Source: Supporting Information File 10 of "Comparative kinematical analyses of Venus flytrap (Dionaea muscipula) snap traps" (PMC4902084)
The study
The authors film Venus flytrap traps of adult plants and of half-year-old, greenhouse-grown seedlings, and measure how the two lobes move during closing and opening. A trap has two lobes joined by a midrib, with teeth along the lobe margins.

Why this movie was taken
It records the slow opening phase of one seedling trap, for comparison with an adult trap. It is a single-view colour time-lapse taken through a horizontally adjusted stereo microscope, with no fluorescent marker; colours are those of the plant and its surroundings. The caption gives one frame per 10 min, played back at 20 frames per second. No clock or scale bar is visible in the two frames checked; seedling traps in the study were about 0.3 to 0.5 cm long. The file was matched by its number and caption; the lobes are already apart in the first frame, so it is unsure at which point of the trap's cycle the recording begins.

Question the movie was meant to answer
How do the lobes of a seedling trap move over time, and does their speed or shape change along the way?

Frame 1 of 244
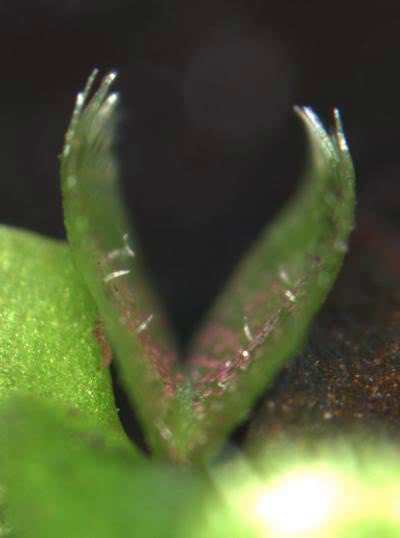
This is a Venus flytrap seedling trap, a leaf blade made of two lobes joined at the midrib, seen nearly end-on so that their spread and curvature can be read in profile. The marginal teeth bar the exit after closure. The short bright projections on the inner faces probably include the trigger hairs, and the pigmented stippling toward the midrib probably marks anthocyanin-rich digestive glands.

In adult traps, bending of the trigger hairs fires action potentials, and two within a short interval usually start closure: water shifts and tissue swelling, with release of stored elastic energy, flip the lobes from outward- to inward-curved. Reopening takes hours and is usually smooth; a slow snap-through has been seen only in a few large adult traps, and both the inner and the outer tissue strain during it (PMC9353449). Turgor change and growth are the proposed drivers, perhaps with net expansion of the inner tissue relative to the outer. The recording, about 40 hours at the stated interval, asks whether a small seedling trap moves steadily or changes speed and curvature on the way.

The trap is open: the lobes diverge from the midrib in a V, yet their upper parts bend inward and the teeth of the two sides lean toward each other. Seedling traps are reported to close without inverting their curvature (PMC9478607), so inward-curved open lobes fit a trap ready to be triggered as well as one still reopening. One frame cannot tell which, or show that the lobes are moving.

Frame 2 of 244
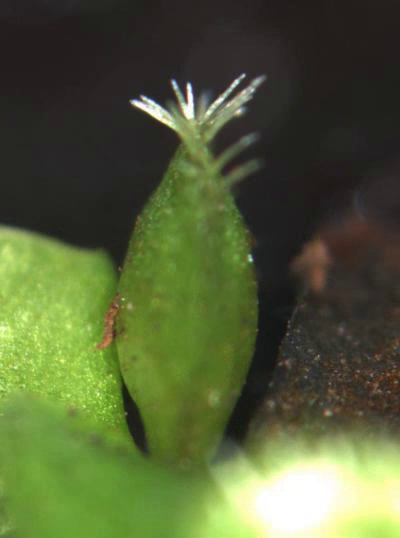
The seedling trap has shut: its lobes have swung together about the midrib and enclose a bulging, spindle-shaped chamber, with the marginal teeth crossed at the top. The V-shaped posture was therefore probably the ready, open trap before triggering.

The whole closure falls between two frames, nominally 10 minutes apart, so its speed cannot be measured here. Growth-driven bending alone would hardly cover this distance so quickly; the likely cause is trigger-hair stimulation, perhaps by the experimenter, followed by rapid water shifts and expansion of the outer tissue relative to the inner. In other seedling traps closure takes seconds, with a reported minimum near 5 s against 0.1 to 0.3 s in adults, and it proceeds without curvature inversion, which suggests purely hydraulic actuation (PMC9478607). The lobes here are inward-curved both before and after closing, which agrees, although the path between is unseen.

The crossed teeth would bar small prey from leaving. Neither prey nor a tight digestive seal can be confirmed, and the trap is now at the starting point for reopening.

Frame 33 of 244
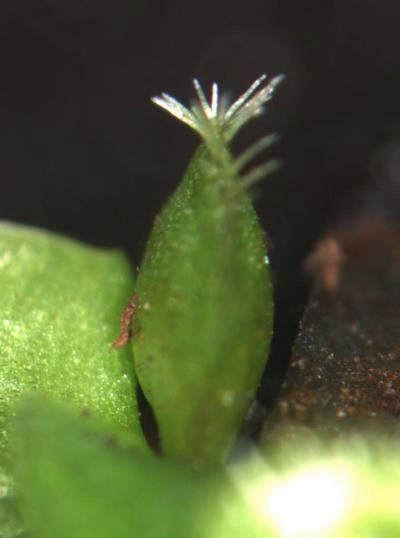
The seedling trap stays shut for about five hours at the stated interval, with no parting of the margins. Its body first settles: the upper flanks draw together by about 3%, mostly within the first half hour, then hold nearly constant until a hint of rewidening near the end. The trap's small sideways displacement is shared by the neighbouring leaf and substrate, so it is not lobe movement.

That early narrowing looks like the tail of closure, with the last of the water shifts still being completed; it is small enough that a slight tilt could contribute. The closed shape is then stable. Probably the redistribution behind closure has not been reversed, and any tissue expansion is still too small to swing the lobes outward. Opening thus does not start at a visible steady rate straight after closure.

The rim is less static than the body: the tips of two crossed apical teeth, one from each lobe, slowly move apart by about a third. In adult traps, continued trigger-hair stimulation by struggling prey promotes tighter sealing and digestion. The few percent of narrowing here is no sign of that, which fits an empty trap, though the chamber's contents remain hidden.

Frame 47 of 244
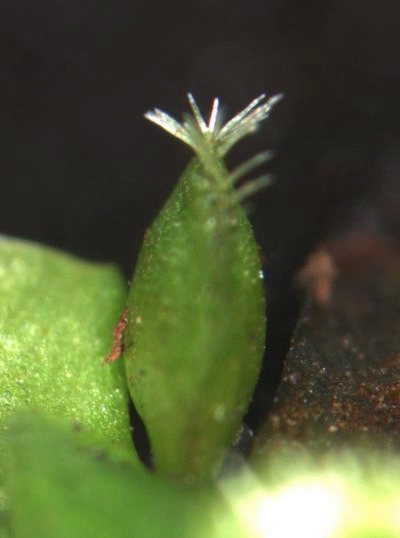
The seedling trap still looks closed through another two hours or so at the stated interval, but its lobes have begun to bow outward. The upper flanks move apart by about 5% and the middle of the trap by about 2%, slowly and with a gently rising rate. The whole trap's downward displacement is shared with the neighbouring leaf and the substrate; the broadening began before that shift, so the shift did not cause it.

No gap forms between the rims, which remain held under crossed teeth. The two apical teeth, one from each lobe, keep moving apart at their tips, and the whole fan of teeth broadens. If the flanks bow outward while the rims stay in contact, the upper blades tilt further inward and their teeth splay, so one process may explain both changes; bending or growth of the teeth, or a small change in viewing angle, could add to it.

The trap therefore probably starts to reopen about five to seven hours after closure, although it remains shut as a barrier. Slow turgor change or tissue expansion is presumably already reshaping the lobes.

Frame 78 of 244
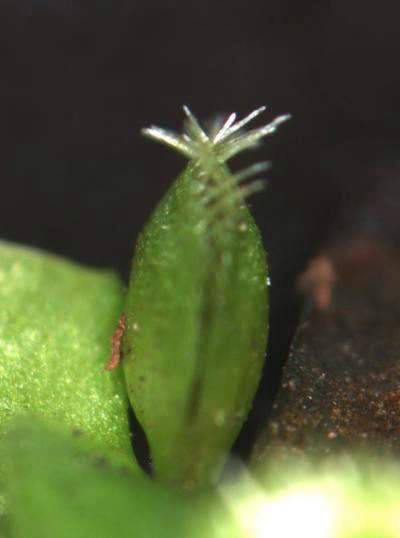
The seedling trap now begins to part its margins. Over this five-hour interval the upper flanks bow apart by about a sixth and the middle by about 8%, continuing the slow broadening already under way. About 10 hours after closure at the stated interval, faint dark lines appear at two places along the seam, one low near the base and one about midway, and deepen separately. The near-end margins are probably parting there into the shaded chamber.

The two lines then join within the last 10-minute step. In that step the lobes move apart about two to three times faster than just before, and the crossed teeth on one side shift abruptly. This looks like a small catch giving way rather than a lobe snapping through, because the step is tiny and the curvature stays inward. In adult traps, a comparable popping of the rim early in reopening is attributed to friction between interlocked teeth and to sticky nectar (PMC9353449).

The apex remains held under crossed teeth, whose tips keep splaying. Slow turgor change or tissue expansion probably loads the lobes outward while the rims hold them, so the opening is uneven in time and place.

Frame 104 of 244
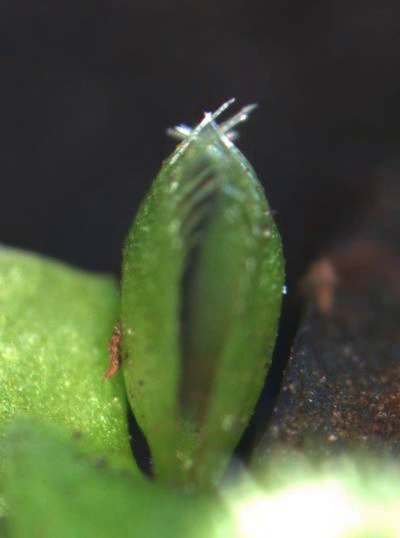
The seedling trap is now clearly reopening, which confirms that the earlier dark lines were a real parting of the margins. Over about four hours at the stated interval, the slit widens and lengthens into an almond-shaped mouth, exposing one lobe's inner face. The side teeth that overhung the opposite rim draw back until they bar the gap, and the apical teeth, after splaying a little longer, reverse and slide back past one another. The apex is still held under crossed teeth, so the rest of the near-end margin leads.

The lobes swing apart roughly twice as fast as in the preceding hours and still accelerate. The motion is mostly smooth but includes small catches: in a few 10-minute steps the crossed apical teeth slip several times farther than usual and the lobes jump slightly with them. Interlocked teeth therefore probably resist opening and store a little strain, as proposed for rim popping in adult traps (PMC9353449). No lobe snaps through.

The upper outline broadens by about a quarter and the mouth by more, so the rims probably turn outward while the lobes remain inward-curved; this end-on view cannot separate that from rotation about the midrib. Slow tissue expansion is a likely driver. No prey is visible in the exposed part, though the chamber is shaded.

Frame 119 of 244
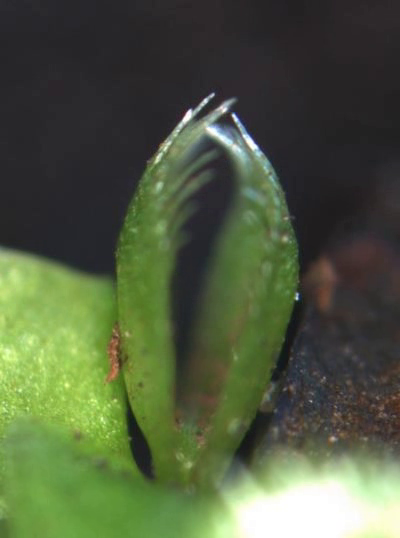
The seedling trap's reopening has now reached the apex: over about two and a half hours at the stated interval, its last crossed teeth slide back until opposing tips barely overlap, and the side teeth end free in the gap. The mouth appears open right through to the background, so the far margins have probably parted too. No captured prey is visible in this wider view, which fits an empty trap. A small pale body, probably a tiny arthropod, appears in single frames on the rim and flanks of the lobes, and the trap keeps opening.

The lobes themselves swing apart, not just their rims: the upper outline broadens by roughly a seventh and the middle by about a tenth, the fastest pace so far, with no clear jump, while the base stays narrow. Both lobes remain inward-curved, so there is no sign of a curvature flip. Such motion fits gradual tissue expansion, probably with some bending near the midrib, rather than release of stored elastic energy.

The lobe away from the neighbouring leaf moves outward more. That leaf may hinder its partner, though unequal growth or a slight tilt of the trap could also explain it.

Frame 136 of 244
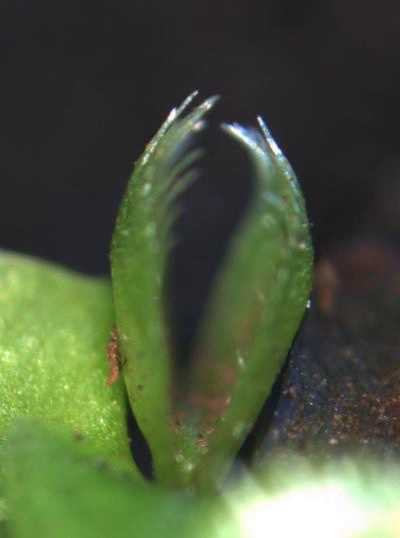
The seedling trap has lost its tooth barrier: the last apical teeth uncross about 21 hours after closure at the stated interval, and the interval ends with a clear gap between the two rows. Prey could now leave, and no prey is visible.

The lobes swing apart smoothly, broadening the upper trap by roughly an eighth in nearly three hours, about a fifth slower than in the previous interval and slowing further toward the end. Opening has thus passed its fastest phase. This final uncrossing causes no jump, unlike the earlier tooth slips, so by now the interlocked teeth were probably holding back little strain.

Each lobe's tip moves farther than its flank while the base stays narrow. On the lobe away from the neighbouring leaf, this increase with height fits rotation near the midrib; its partner's tip moves somewhat more than rotation predicts, so slight unbending probably contributes. Both lobes remain inward-curved, with no flip. The drive is probably still slow tissue expansion, concentrated near the midrib.

The lobe beside the leaf still lags, especially low on its flank, which fits mechanical hindrance but does not exclude uneven growth.

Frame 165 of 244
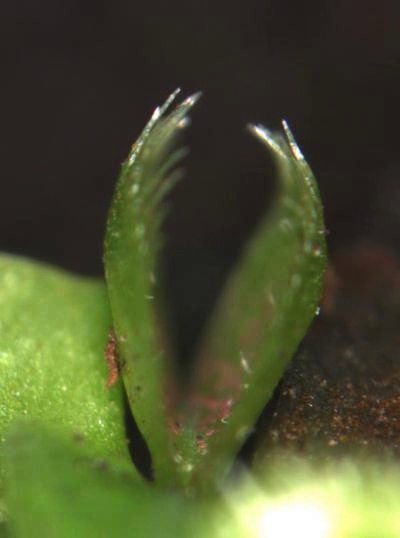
The seedling trap keeps reopening but has slowed: its outline broadens by about a tenth in nearly five hours at the stated interval, roughly half the previous hourly rate, and the pace still falls within this stretch. The opposing apical teeth, barely clear of each other before, now stand well apart. The tissue expansion thought to drive opening is probably tapering off, as turgor and wall strain approach balance. The bluish ambient light, perhaps daylight, fades during this stretch, but opening was already slowing before it faded, so its loss did not start the slowing; a light or temperature effect on the later pace remains possible. The light change could also explain why the pigment near the midrib looks redder.

The base still barely widens, while the tips move farther than the flanks. On both lobes this exceeds simple rotation at the midrib, so slight unbending of the upper blade probably adds to it. The flank of the lobe beside the leaf still moves about half as far as its partner's. Both lobes remain inward-curved, with no flip or jump.

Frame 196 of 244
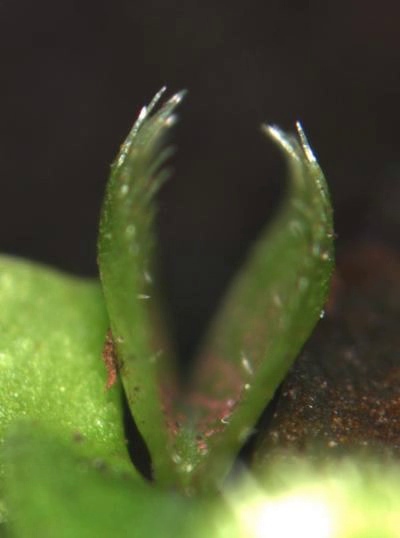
The seedling trap keeps reopening but is settling: its outline broadens by only about 6% in just over five hours at the stated interval, against about a tenth in the previous stretch. The apical gap grows by about half, faster early than late, with no jump. This fits a tapering of the tissue expansion thought to drive opening, although turgor and growth are not visible here.

The base barely widens, and both tips move roughly twice as far as their flanks, somewhat more than rotation at the midrib predicts. Slight unbending of the upper blades probably continues, yet both lobes remain inward-curved. The two flanks now move almost equally, so the earlier lag beside the leaf has nearly gone, which weakens the idea of lasting hindrance by that leaf.

A small body, probably a tiny arthropod, appears in separate single frames on the lobe away from the leaf: first at the rim beside the inner face, later on the outer face, and once more, faintly, near the rim. The trap does not close. The trigger hairs stand deeper on the inner faces, so the visitor probably missed them, but one frame every 10 minutes cannot show where it walked.

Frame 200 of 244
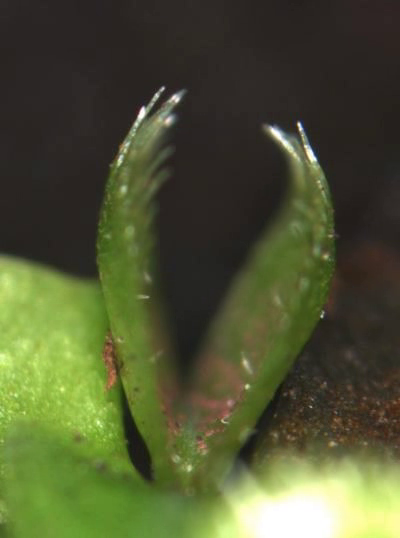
The seedling trap barely moves over these 40 minutes at the stated interval. Its outline broadens by less than 1%, and the tips of the two lobes draw apart by a similarly tiny amount, close to what this view can resolve. Both lobes shift outward rather than in one shared direction, so very slow opening is more likely than drift of the whole plant. Such a small change is compatible with the pace of the previous stretch; it shows neither further slowing nor a stop.

Both lobes keep their inward curvature, and the marginal teeth keep their angles, with no sign of a flip or of renewed closure. The expansion of inner tissue thought to drive opening has therefore probably not ended, but continues at a low rate, although neither growth nor turgor can be seen directly.

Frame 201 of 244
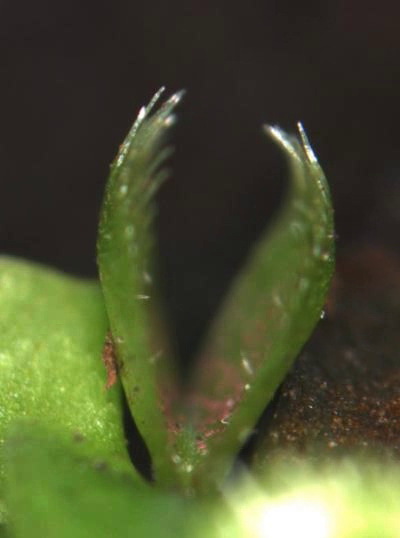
The seedling trap does not visibly move over this single 10-minute step at the stated interval: both lobes keep their spread and inward curvature, and the marginal teeth keep their angles. At the pace of the preceding hours, the trap would broaden by only about 0.1%, less than this view can resolve, so the stillness does not show that opening has stopped. It does rule out a sizeable closing movement or a sudden jump outward within this step. The tissue expansion thought to drive opening may be continuing too slowly to see here, and only a longer stretch can tell whether it has ended.

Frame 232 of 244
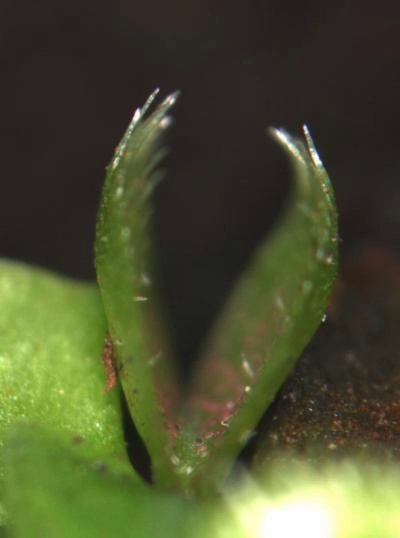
The seedling trap is still reopening, but only creeping: its outline broadens by about 2% in just over five hours at the stated interval, somewhat under half of the rate in the last comparable stretch. The apical gap grows by about a tenth, a little faster early than late and without a jump. The apparent stillness of a single 10-minute step was therefore slow motion, and the continued slowing suggests that tissue expansion is nearing its end, although growth and turgor remain unseen.

Both tips again move farther than their flanks, while the base hardly widens, so rotation near the midrib with slight upper unbending still fits. The flanks move almost equally, and both lobes stay inward-curved.

A small brownish body, perhaps an arthropod, appears briefly near the upper rim of the lobe away from the leaf. The trap does not close, so it probably missed the trigger hairs or bent them too little; contact with them cannot be seen.

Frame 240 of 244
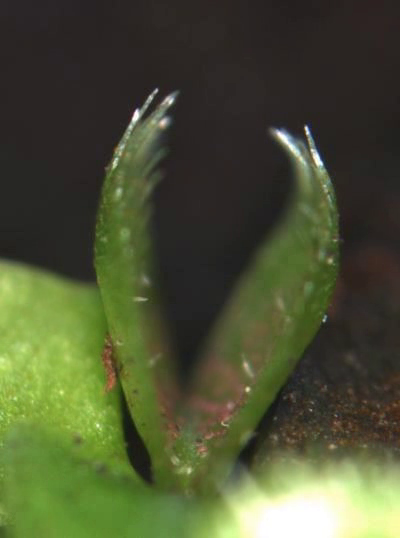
The seedling trap has almost stopped reopening: over 80 minutes at the stated interval its outline broadens by only about half a percent, and the outermost tooth tips on the two sides draw apart by about one percent. This is near the limit of the view, but the lobes shift in opposite directions, which fits continued creep better than drift of the plant. The pace matches the previous stretch, so no further slowing can be read from so short an interval.

Both lobes remain curved inward, as they were in the ready trap before closure, and the teeth keep their angles. This seedling has therefore reopened this far without the change to outward curvature that reopening adult traps undergo, usually smoothly and only rarely by snapping through (PMC9353449). Probably the inner tissue is close to balancing the outer, with only residual growth or turgor adjustment moving the lobes, although neither is visible. Nothing suggests renewed closure.

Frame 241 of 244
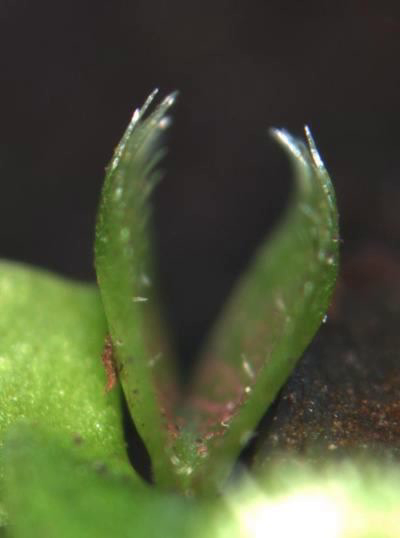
The seedling trap does not visibly move over this 10-minute step at the stated interval: both lobes keep their spread and inward curvature, the marginal teeth keep their angles, and the narrow space between one lobe's base and the neighbouring leaf stays the same. At the recent pace the trap would broaden by well under a tenth of a percent, too little to resolve here, so the stillness cannot show whether opening has ended. It does rule out a sudden jump or renewed closure within this step. The leaf's slightly brighter look is probably a lighting change, not a change in the tissue. The inner and outer tissues are probably close to balance, with any remaining growth or turgor adjustment too slow to see.

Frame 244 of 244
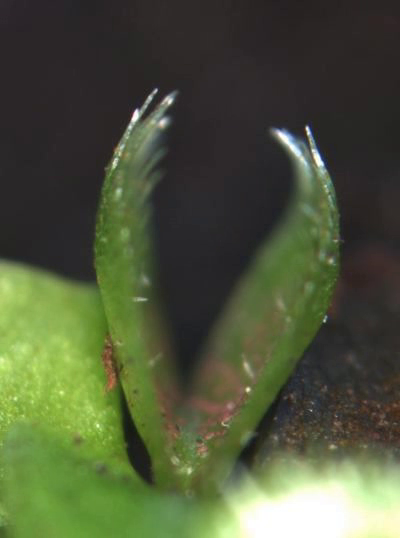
The seedling trap ends the recording open and nearly still. Over these last 30 minutes at the stated interval, its lobes keep their spread and inward curvature, and its teeth keep their angles. At the recent creep the trap would broaden by only about 0.2%, at or below what this view resolves, so very slow opening may continue, but there is no jump or renewed closure.

Across some 40 hours, the trap's speed clearly changed: closure within one frame interval, about five hours shut with little change, slow bowing of the lobes under locked teeth, parting of the margins from about 10 hours, fastest opening near 18 to 19 hours, then progressive slowing. Small catches marked the early parting, but no lobe snapped through. Its shape changed mainly by the lobes swinging apart near the midrib, with slight upper unbending and no curvature flip. This fits slow tissue expansion approaching a balance, with friction between teeth shaping its first hours, though turgor and growth were never measured. Whether the trap is ready to be triggered again cannot be told.

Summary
A Venus flytrap seedling trap is two lobes hinged on a midrib. Trigger-hair signals are known to start closure through water shifts and tissue swelling; reopening is thought to rely on slower turgor change and growth. At the stated 10-minute interval, the open, inward-curved trap shut between frames 1 and 2, probably after stimulation, though none was seen. It narrowed by a few percent more, mostly in the first half hour, then kept its shape until about five hours. From about five to seven hours its lobes slowly bowed outward under locked teeth. Faint dark lines appeared low and midway along the seam about 10 hours after closure and joined abruptly at frame 78 (about 13 hours). The gap became a mouth by 17 hours and reached the apex by about 20; the last teeth uncrossed near 21 hours. The lobes kept swinging apart, more and more slowly, and by frame 244 (about 40 hours) barely moved, still closer together than in frame 1. No captured prey was visible, which fits an empty trap reopening without digestion. Turgor and growth were not measured.

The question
The movie answers this partly: clearly for the slow opening, poorly for closure. Opening speed changes: a nearly still phase (frames 2 to about 30), slow bowing (about 33 to 77), a step up in speed when the margins part (78), a maximum near frames 108 to 116, then slowing (136, 165, 201, 244). Brief tooth slips (78, 86, 90, 95) interrupt the otherwise smooth motion. Shape changes mainly by lobe rotation near the midrib, with slight upper unbending; both lobes stay inward-curved, without a curvature flip or snap-through. An adult trap filmed for comparison also opened gradually, but its lobes ended outward-curved. A bluish ambient light returned after about 144 frames, which fits 24 hours and supports the stated interval. Closure falls within one frame interval, so its speed and path are unresolved. One end-on view cannot show curvature along the midrib, and one trap cannot represent all seedlings.

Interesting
First, reopening was incomplete and uneven. Comparing frames 1, 2 and 244, the outline regained roughly 70% of its lost width and the apical gap about half; the lobe beside the leaf recovered less than its partner. The expansion may be limited in one cycle, or the leaf may obstruct that lobe. The shortfall is clear, its cause uncertain. Longer recordings with the leaf removed would test this.

Second, the lobes bowed outward for hours before any gap showed, and the crossed apical teeth splayed meanwhile (frames 33 to 85). The rims may hold while the flanks are already being driven apart, which would tilt the teeth. The broadening is well supported; the link to the teeth is a guess, because slight tilt could contribute. Two-camera tracking of flanks and tooth bases would test it.

Third, the margins parted low and midway before the apex, and the joining of the gaps and later tooth slips came as small jumps. Friction or sticky nectar between teeth could cause this, as suggested for rim popping in adult traps (PMC9353449). The jumps are small but shared by lobes and teeth; the cause is a guess. Faster imaging of traps with and without trimmed teeth could separate friction from uneven tissue expansion.

